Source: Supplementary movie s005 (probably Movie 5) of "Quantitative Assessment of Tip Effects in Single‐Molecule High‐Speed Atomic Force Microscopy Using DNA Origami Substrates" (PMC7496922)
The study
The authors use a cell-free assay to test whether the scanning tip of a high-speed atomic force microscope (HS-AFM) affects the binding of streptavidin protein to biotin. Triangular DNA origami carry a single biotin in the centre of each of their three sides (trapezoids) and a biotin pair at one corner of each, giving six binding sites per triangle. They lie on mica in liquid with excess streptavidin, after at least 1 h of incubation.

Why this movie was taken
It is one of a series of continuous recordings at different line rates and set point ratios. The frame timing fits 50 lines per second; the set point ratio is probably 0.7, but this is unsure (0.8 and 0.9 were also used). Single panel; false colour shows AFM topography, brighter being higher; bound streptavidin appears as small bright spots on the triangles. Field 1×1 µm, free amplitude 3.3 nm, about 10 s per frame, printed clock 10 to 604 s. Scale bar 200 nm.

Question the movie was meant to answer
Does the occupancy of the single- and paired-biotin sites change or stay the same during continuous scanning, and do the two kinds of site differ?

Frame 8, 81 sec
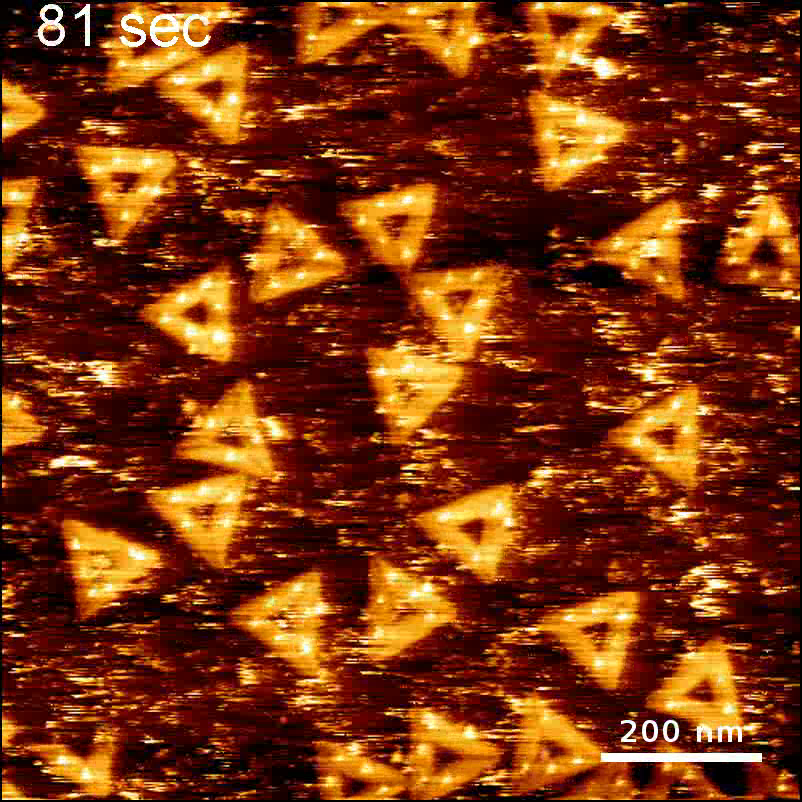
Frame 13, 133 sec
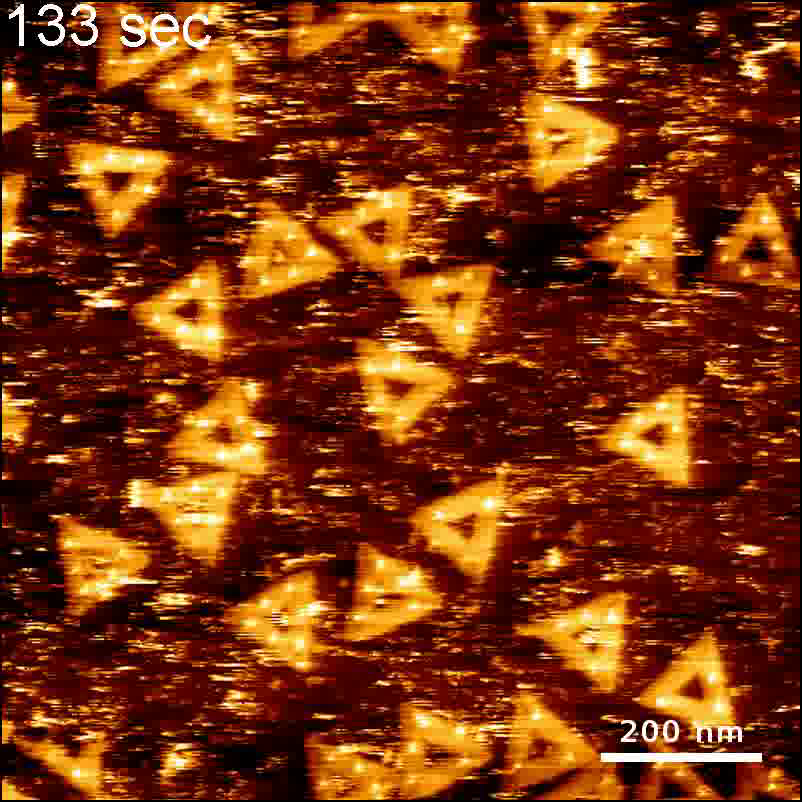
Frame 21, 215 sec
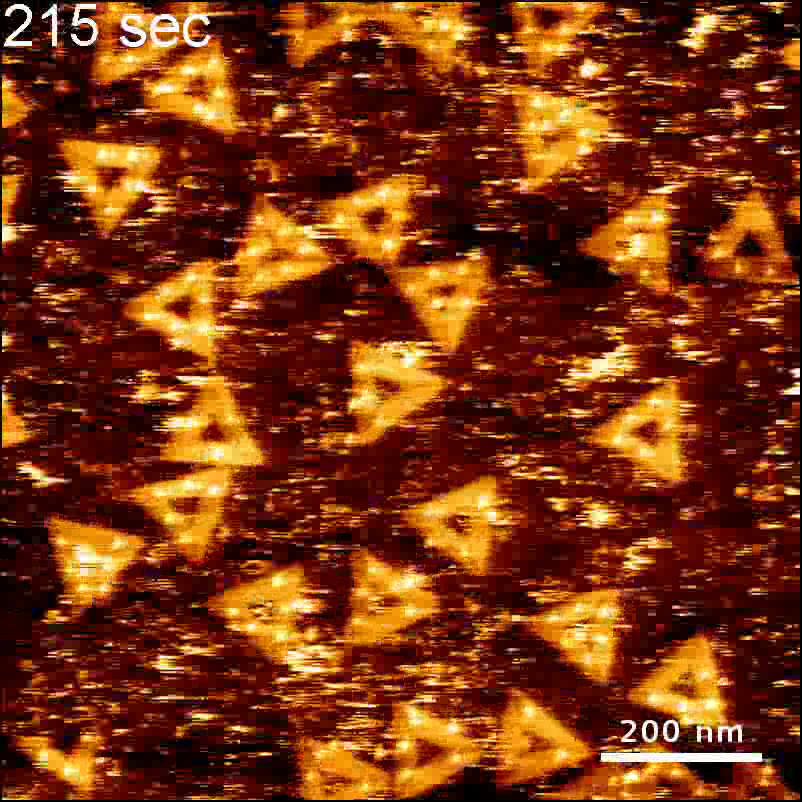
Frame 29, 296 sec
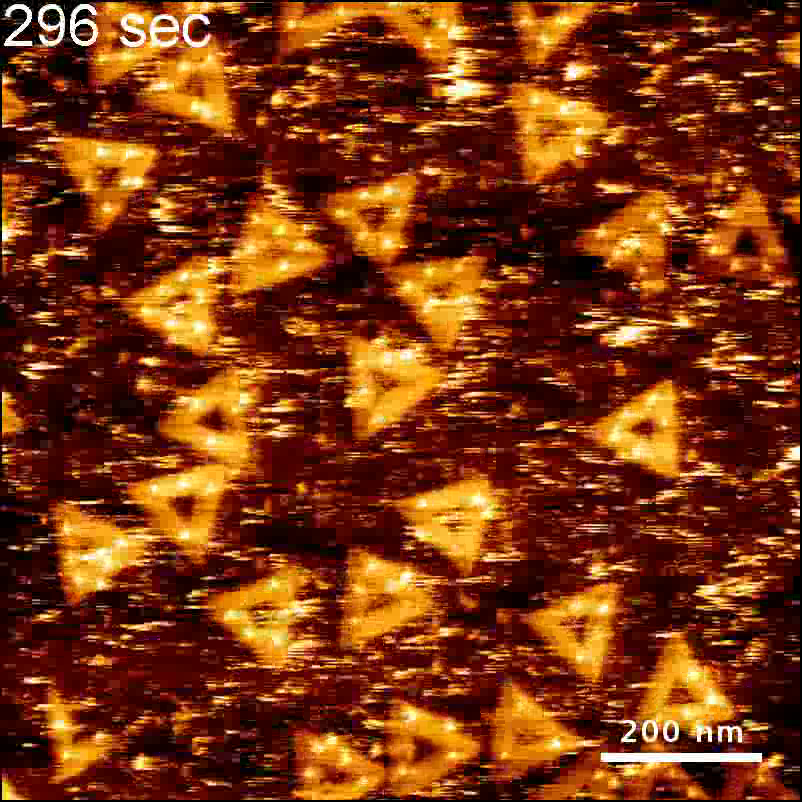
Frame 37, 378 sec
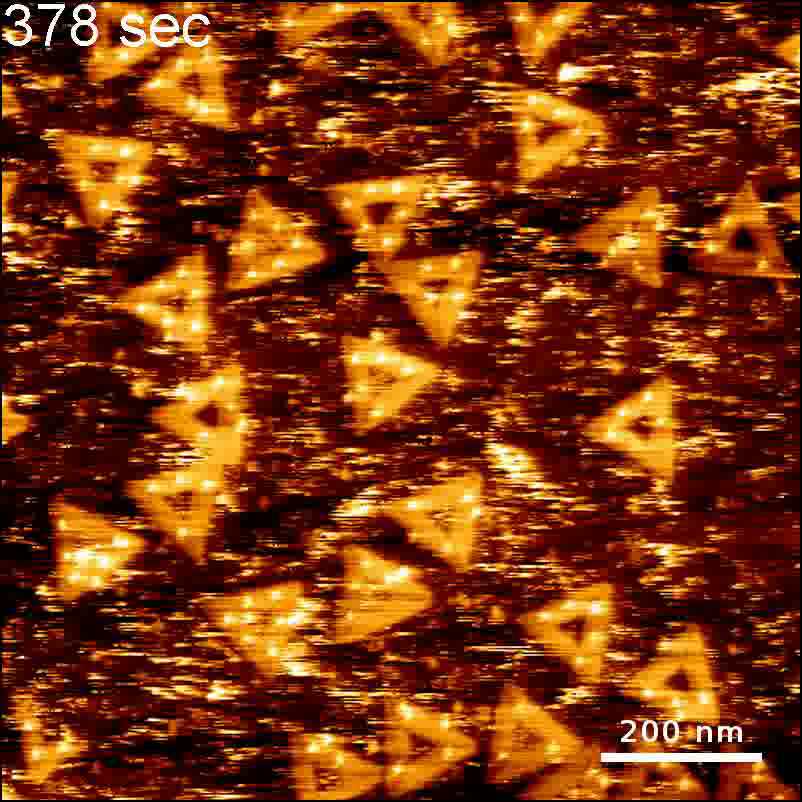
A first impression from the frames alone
Some emptied sites refill while others stay blank for minutes despite excess streptavidin. Seen (followed in the notes): the mid-arm site above the scale bar returns only for 215-245 s; the apex-up triangle's corner pair is bare for about four minutes, filled at 327 s and later lost again; the upper-left triangle's lost pair spot was still absent at 378 s. Established: biotin-streptavidin association is fast, so with abundant active protein an accessible biotin should not usually stay vacant for minutes. Inference: vacancy may have several causes: biotin strand pulled out (cannot refill), biotin buried or blocked, or very little active free protein near the surface. Refilling proves that release at those sites left a usable biotin behind.

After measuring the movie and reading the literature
Emptied biotin sites: some refill, some stay bare
After fast scanning empties biotin sites on DNA triangles, about half of the emptied sites that could be followed were filled again, mostly within about a minute, while others stayed bare to the end of the film, a contrast the source paper already shows for two sites and blames on the tip.

Streptavidin should hold biotin almost for ever, yet fast scanning empties sites on these DNA triangles. The question is what then happens to the emptied anchor. What can be seen is how long sites stay bare; why they stay bare is untested, because the film offers no change of protein concentration and no label on the biotin strand.

On the six best-tracked triangles, 24 vacancies began during the film: 13 refilled and 11 were still empty at the end. Eleven refilled within about a minute, while 11 lasted two minutes or more, two of which refilled. The upper-left triangle lost a corner protein at frame 21 and stayed bare for the last 390 s. One triangle shows both outcomes: one arm stayed empty from frame 22, and a second arm was blank for about 400 s before a sharp spot returned within about 2 px. Filled sites on that triangle stayed bright. Two of the first reader's examples fail as written: the apex-up corner was not clearly filled at 327 s but returned near 450 s, and the return above the scale bar is weak and streaky.

Two classes of vacancy fit better than one rate, also with one event per site or any triangle left out. But several checks went the other way. The advantage fades for events longer than four frames without the most active site (p 0.08), for the seven innermost events without that site (p 0.09), and when empty is called more loosely. That site's losses may be partly misread. A second 50 Hz film gives 47 refilled and 36 open vacancies; two classes win over all its sites but not on three better-held triangles (p 0.13). Two sites changed from short to long vacancy. Association rates in print at 20 nM allow waits from seconds to minutes, so a long vacancy alone does not demand a damaged anchor. Pulled-out strands, buried biotin and tip obstruction cannot be separated.

A 10 Hz film stays mostly full by eye, and the paper plots no monodentate loss there, which points to the tip and not to lack of protein.

Most of this is in the paper. Fig. 1 sets a site empty for 350 s beside one that refills, this film's own yield curve shows a recovery near 220 s, and a shielded biotin is proposed. Figs. 4 and S2 identify the film as set point 0.8. PMC11475364 later classified such sites. What remains is a small, unsettled comparison of vacancy times.

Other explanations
1. All emptied sites equivalent, with one slow rebinding rate (about 25%). For: 20 nM protein and published kon of 1e5-1e7 per M per s give mean waits of 500-5 s, so minutes of vacancy need no damage; this undercuts the reader's premise. It also fits the s017 subset. Against: 11 of 24 vacancies refill within 6 frames while 9 of 11 long ones do not refill.
2. Short vacancies largely misread (streaks, compression, rotation, a neighbouring spot), leaving one slow class (about 20%). For: A(65,72), triangle R, threshold dependence. Against: E frames 5-16 and L frames 15-53 are plain by eye.
3. Tip blocks rebinding at all sites (the authors' first account). Explains low yield; alone it does not explain unequal sites. Not excluded as a contributor.
4. Biotin strand pulled out. Compatible with the 11 vacancies that stay open; nothing in the images separates it from a buried biotin.
5. Protein depletion: unlikely, since other sites refill throughout and the 10 Hz film stays full.
Note: a pair site can refill on its second biotin, so the reader's 'proves a usable biotin' holds best for single-biotin sites, such as the L mid-arm.

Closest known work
PMC7496922 (source, opened): same contrast in two example sites, average recovery, reversible shielding proposed. No per-site vacancy statistics.
PMC11475364 (opened; nearest outside the source): HS-AFM at 50 ms per frame of streptavidin on biotin-DNA origami with 200 nM protein. About 400 sites sorted into constant-on, constant-off and fluctuating; t_on and t_off measured; constant-off put down to missing or unlabelled staples. Differs: about 105 s record, and start and end intervals left out, so long vacancies opened during scanning are not analysed.
What is left as new: a small vacancy-time comparison (24 events) hinting at two classes, partly failing in stricter subsets.
PMC6394990 (passages opened): biotin-streptavidin association slower than the diffusion limit.
Seen only in search results: PMC5913233 (site-dependent strand incorporation and accessibility); PMC12257290 (streptavidin arrays on origami).

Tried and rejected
Pose fits for B, D, F, H, K, M, N, O, S were too unstable, so these were left out; U and T were cut before rotation. A full tracking search gave no output. Mid versus corner: 8 of 15 against 5 of 9 vacancies refilled, no difference. The s017 test in a check used misaligned triangle labels and is discarded; a check is the corrected run. Searches for tip-induced strand extraction from origami found no direct test. Not possible here: protein titration, labelled or doubly anchored strands, blind scoring.

